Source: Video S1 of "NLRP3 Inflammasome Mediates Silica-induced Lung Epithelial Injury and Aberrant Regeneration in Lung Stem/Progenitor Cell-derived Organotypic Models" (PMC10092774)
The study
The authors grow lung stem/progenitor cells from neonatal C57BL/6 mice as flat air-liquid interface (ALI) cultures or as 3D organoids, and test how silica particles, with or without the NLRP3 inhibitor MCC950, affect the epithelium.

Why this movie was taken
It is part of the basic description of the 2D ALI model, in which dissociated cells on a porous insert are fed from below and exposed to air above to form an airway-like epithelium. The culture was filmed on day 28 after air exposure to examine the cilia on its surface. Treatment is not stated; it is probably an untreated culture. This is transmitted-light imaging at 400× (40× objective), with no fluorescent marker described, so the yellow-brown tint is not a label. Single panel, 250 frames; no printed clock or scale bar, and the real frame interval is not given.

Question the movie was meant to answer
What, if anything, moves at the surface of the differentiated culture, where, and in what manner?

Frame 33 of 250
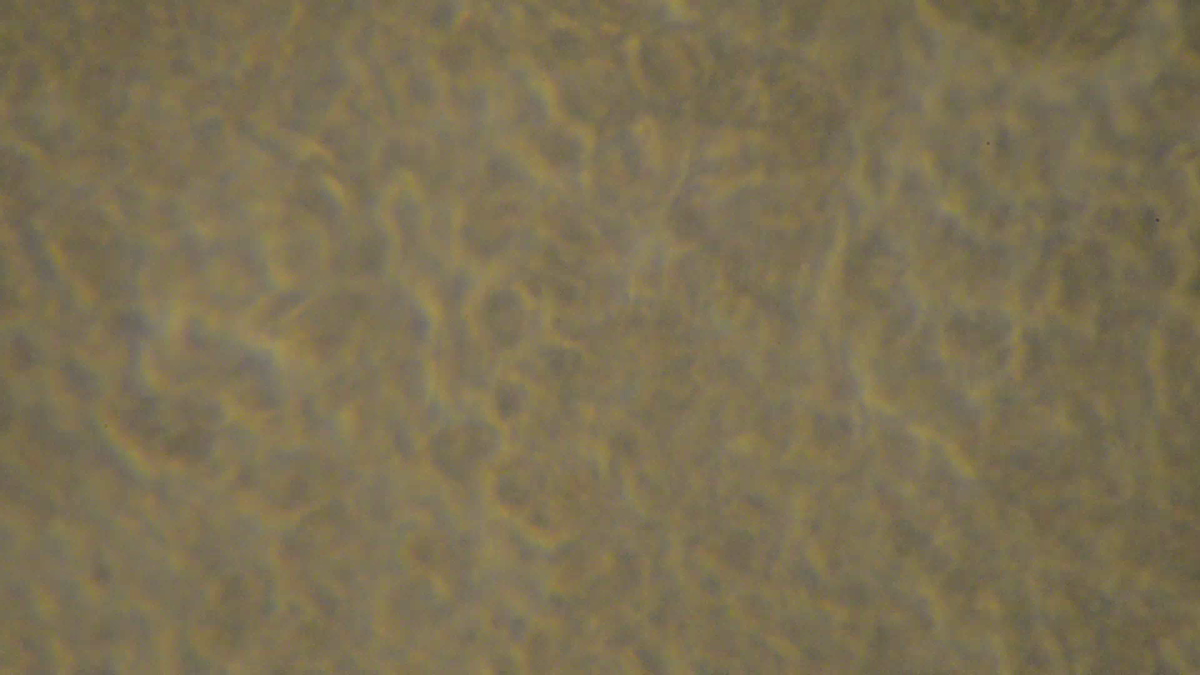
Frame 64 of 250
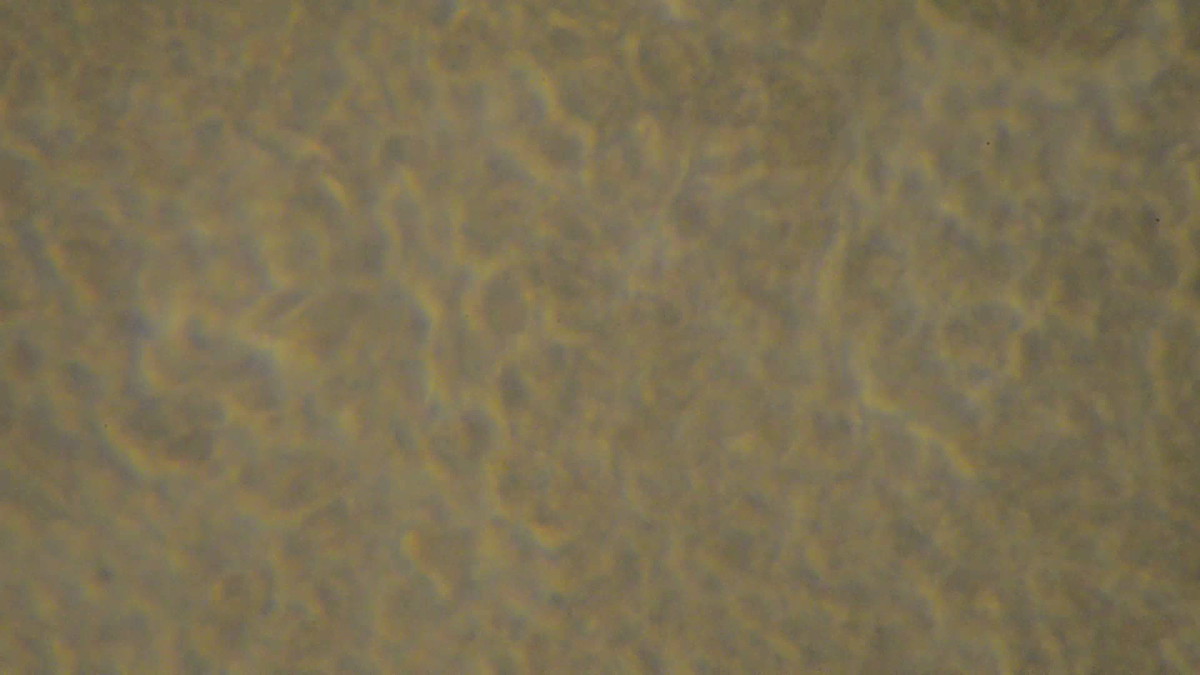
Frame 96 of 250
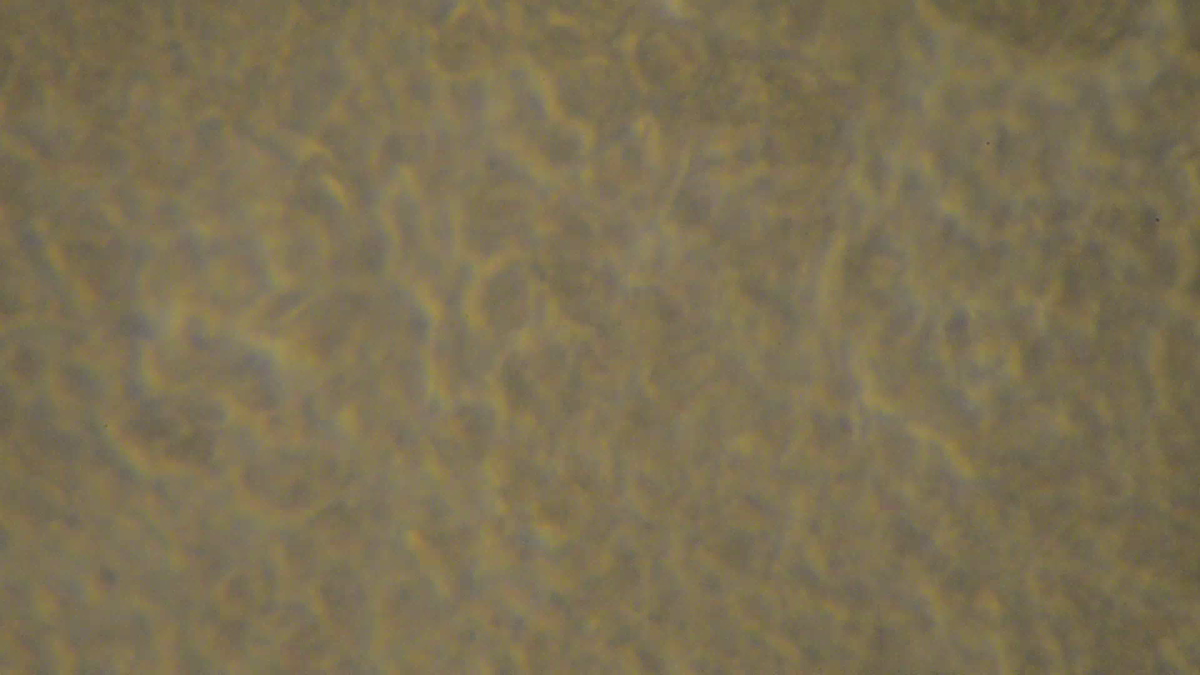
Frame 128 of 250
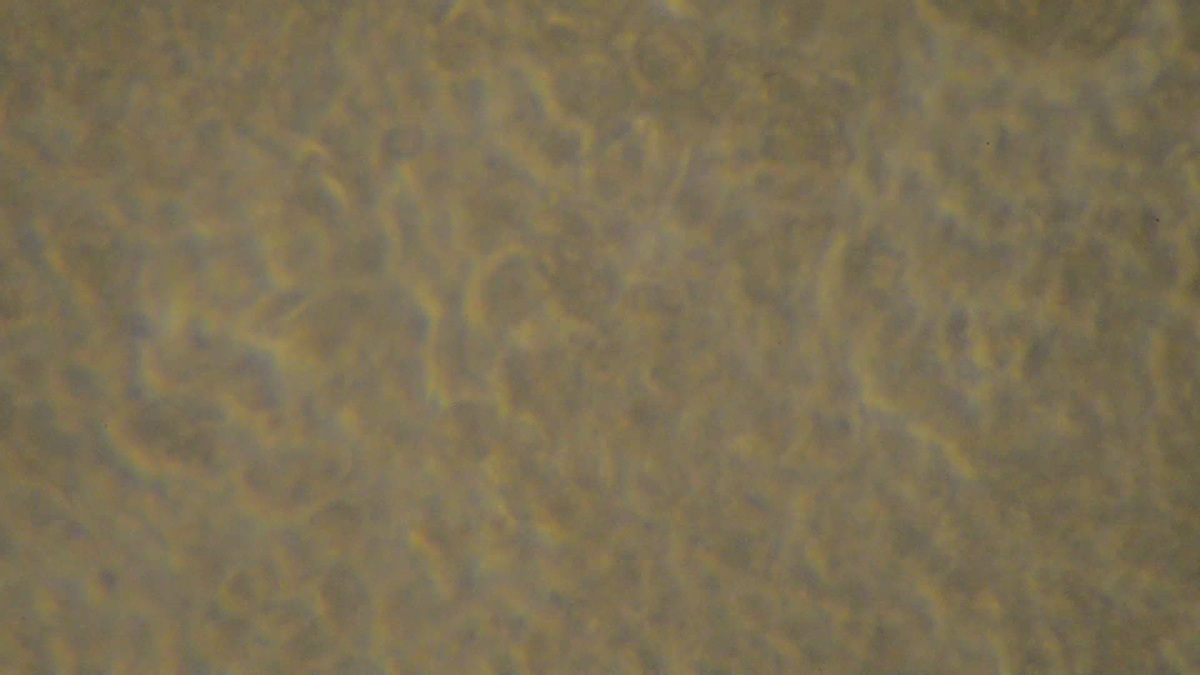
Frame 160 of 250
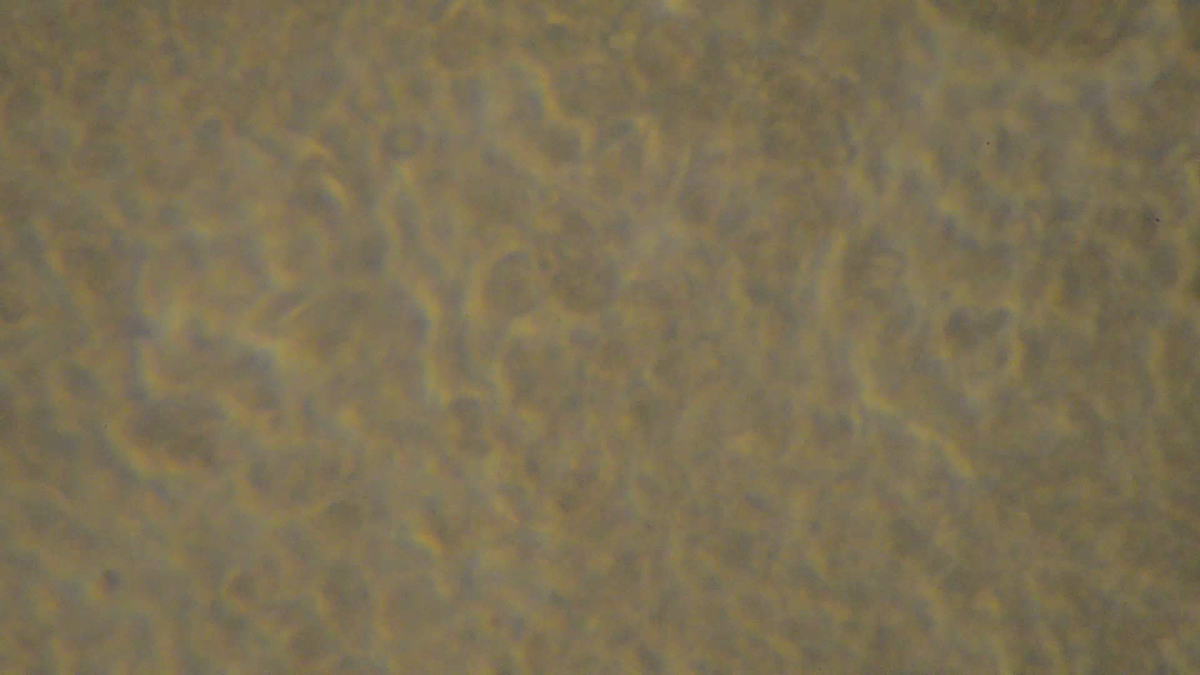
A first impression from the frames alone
The small vortex is much faster than the neighbouring current, so it probably has its own motor. Seen: the central ring-shaped profile advances by about two thirds of its width during the movie, while the patch, which is wider than the ring, completes about two turns. Taking the patch as roughly 1.5 ring widths across (an estimate by eye), material halfway out travels more than four ring widths, several times farther than the carried bodies. The two senses fit together like gears: counterclockwise flow round the island and clockwise turning of the patch both move material the same way on their facing sides. This invites the explanation that the patch is a passive eddy of the central stream. Inference: the speed mismatch argues against it, unless the carried bodies greatly lag the fluid. No clear flicker marks the patch, so its motor is hidden. It could be ordered cilia below the focal plane, or the patch could be a shed ciliated cell or cluster turned by its own cilia.

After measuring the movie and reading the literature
A tiny fast-spinning patch beside a slow current
In one film of a lab-grown mouse airway surface, one small round patch spins on the spot about twice while nearby mucus creeps several to ten-odd times more slowly, so the visible current is unlikely to turn it; cilia acting locally are the likely but unseen cause.

What was not tested comes first. Nothing here shows what drives the patch. The only motor test the file allows, a search for beat-frequency flicker, found nothing beyond what drifting texture gives, although two other spots flicker sharply. The claim rests on one patch, two turns, one of three movies.

An airway culture at the air-liquid interface should show cilia beating and mucus drifting. This one also has a small round patch that turns on the spot. Its picture returns after about 116 frames with correlation 0.73, which 0 of 136 control windows approached. Between returns, the best-matching angle steps in order through a full circle, near 180 degrees at half the period; 18 of 19 starting frames fall between 124 and 216 degrees. So it rotates rather than pulsates. All annuli share the period and the pivot stays within a pixel per turn: material does not shear apart as in a simple liquid eddy. Frame-by-frame rigidity is not shown, since part-turn matches in the outer ring are no better than chance.

The neighbouring stream is slow: 14 tracks give a median of 0.14 and a maximum of 0.19 px/frame. The patch rim moves at 0.6-1.0 px/frame measured directly, and 1.1-2.2 by its period. The reader's 'several times farther' therefore holds, at about 4 to 15 fold.

Speed alone does not rule out a passive eddy, but spin is a stronger test. A free passive disc turns at half the local vorticity (established physics). The visible stream could supply at most 0.002-0.004 rad/frame; the patch turns at 0.054. The gear-like match of senses cannot make up a 13 to 25 fold shortfall. A hidden fast fluid layer could, and clear fluid without tracers is unmeasured, although no fast component appeared in 168 stream windows.

I therefore infer a local drive, most likely a small circular domain of cilia, with a trapped ciliated cell or cluster as the main rival. The patch is not fast for this laboratory's cultures: the large swirl in Video S2 reaches about 5.8 px/frame, if scale and frame interval match. The slow stream may be the unusual member.

The paper does not report it: the text passages, supplement and Figures 3, 4 and S1-S3 contain no flow analysis. Khelloufi and colleagues (PMC5799192) describe swirls down to 10 micrometres, of both senses, beside linear flows, driven by circularly ordered cilia. This is a mouse case of that known kind; only the measured mismatch with its neighbour is left as new.

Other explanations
1. Shed ciliated cell or cluster turned by its own cilia, about 20%. For: round, isolated, uneven turning, slight extra high-frequency power. Against: pivot does not wander over two turns, so it would have to be trapped or tethered; no beating fringe seen. Not excluded.
2. Passive body driven by an unseen fast fluid layer, about 14%. For: turning sense fits an upward stream on its left; carried bodies can lag fluid; no tracer is visible in the gap, so clear fluid there is unmeasured. Against: shear would have to be 13-25 times that of the visible bodies; no fast component in 168 stream windows.
3. Passive eddy of the visible stream, about 3%. Against: the vorticity shortfall and the single period at all radii.
4. Artefact or non-rotational pulsation, about 3%. For: part-turn matches are weak in the outer ring. Against: ordered angles through a full circle, smooth intermediate frames, no drift or looping.

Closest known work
Nearest: PMC5799192 (opened; human bronchial cultures): circular domains from 10 micrometres (a few ciliated cells) to the whole chamber, both senses, coexisting with linear flows, driven by circularly ordered cilia; mucus often turns like a rigid body at constant angular velocity. Same: small independent swirl, one period at all radii. Differs: human; cilia and beads mapped there, not here; our turning is uneven. Left as new: one mouse example with the speed and vorticity mismatch to a neighbouring stream measured; I did not find that comparison in the passages read.
PMC7242329 (opened): model giving localized, swirly and aligned regimes. Differs: simulation.
PMC4975472 (opened): mucus 'hurricanes', localized ones routinely observed. Differs: millimetre scale.
PMC11870595 (opened): mouse brain ventricle, local ciliary domains and circular cell groups shaping microflows. Differs: brain.
PMC11888266 (not opened, abstract): self-propelled airway ciliated spheroids; precedent for the shed-cluster rival.
PMC8620232 (not opened, abstract): goblet-cell mucus threads; relevant to tethering.

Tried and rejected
Angular-harmonic winding gave about 1.9 turns in the patch, but background spots gave up to 2.9: not used. Short-lag rotation fits read low because static texture pulls them to zero. Velocimetry after mean subtraction at lag 20 read the stream low; direct tracks were added. Coarse vorticity understated stream shear, so finer windows were run and doubled the maximum, lowering my earlier 25-fold shortfall to 13-25 fold. Part-turn matching failed in the outer ring, so the word 'rigid' was narrowed to 'one period at all radii'. A hunt for a beating motor was inconclusive. Two faint movers in Video S2 showed no clear rotation.

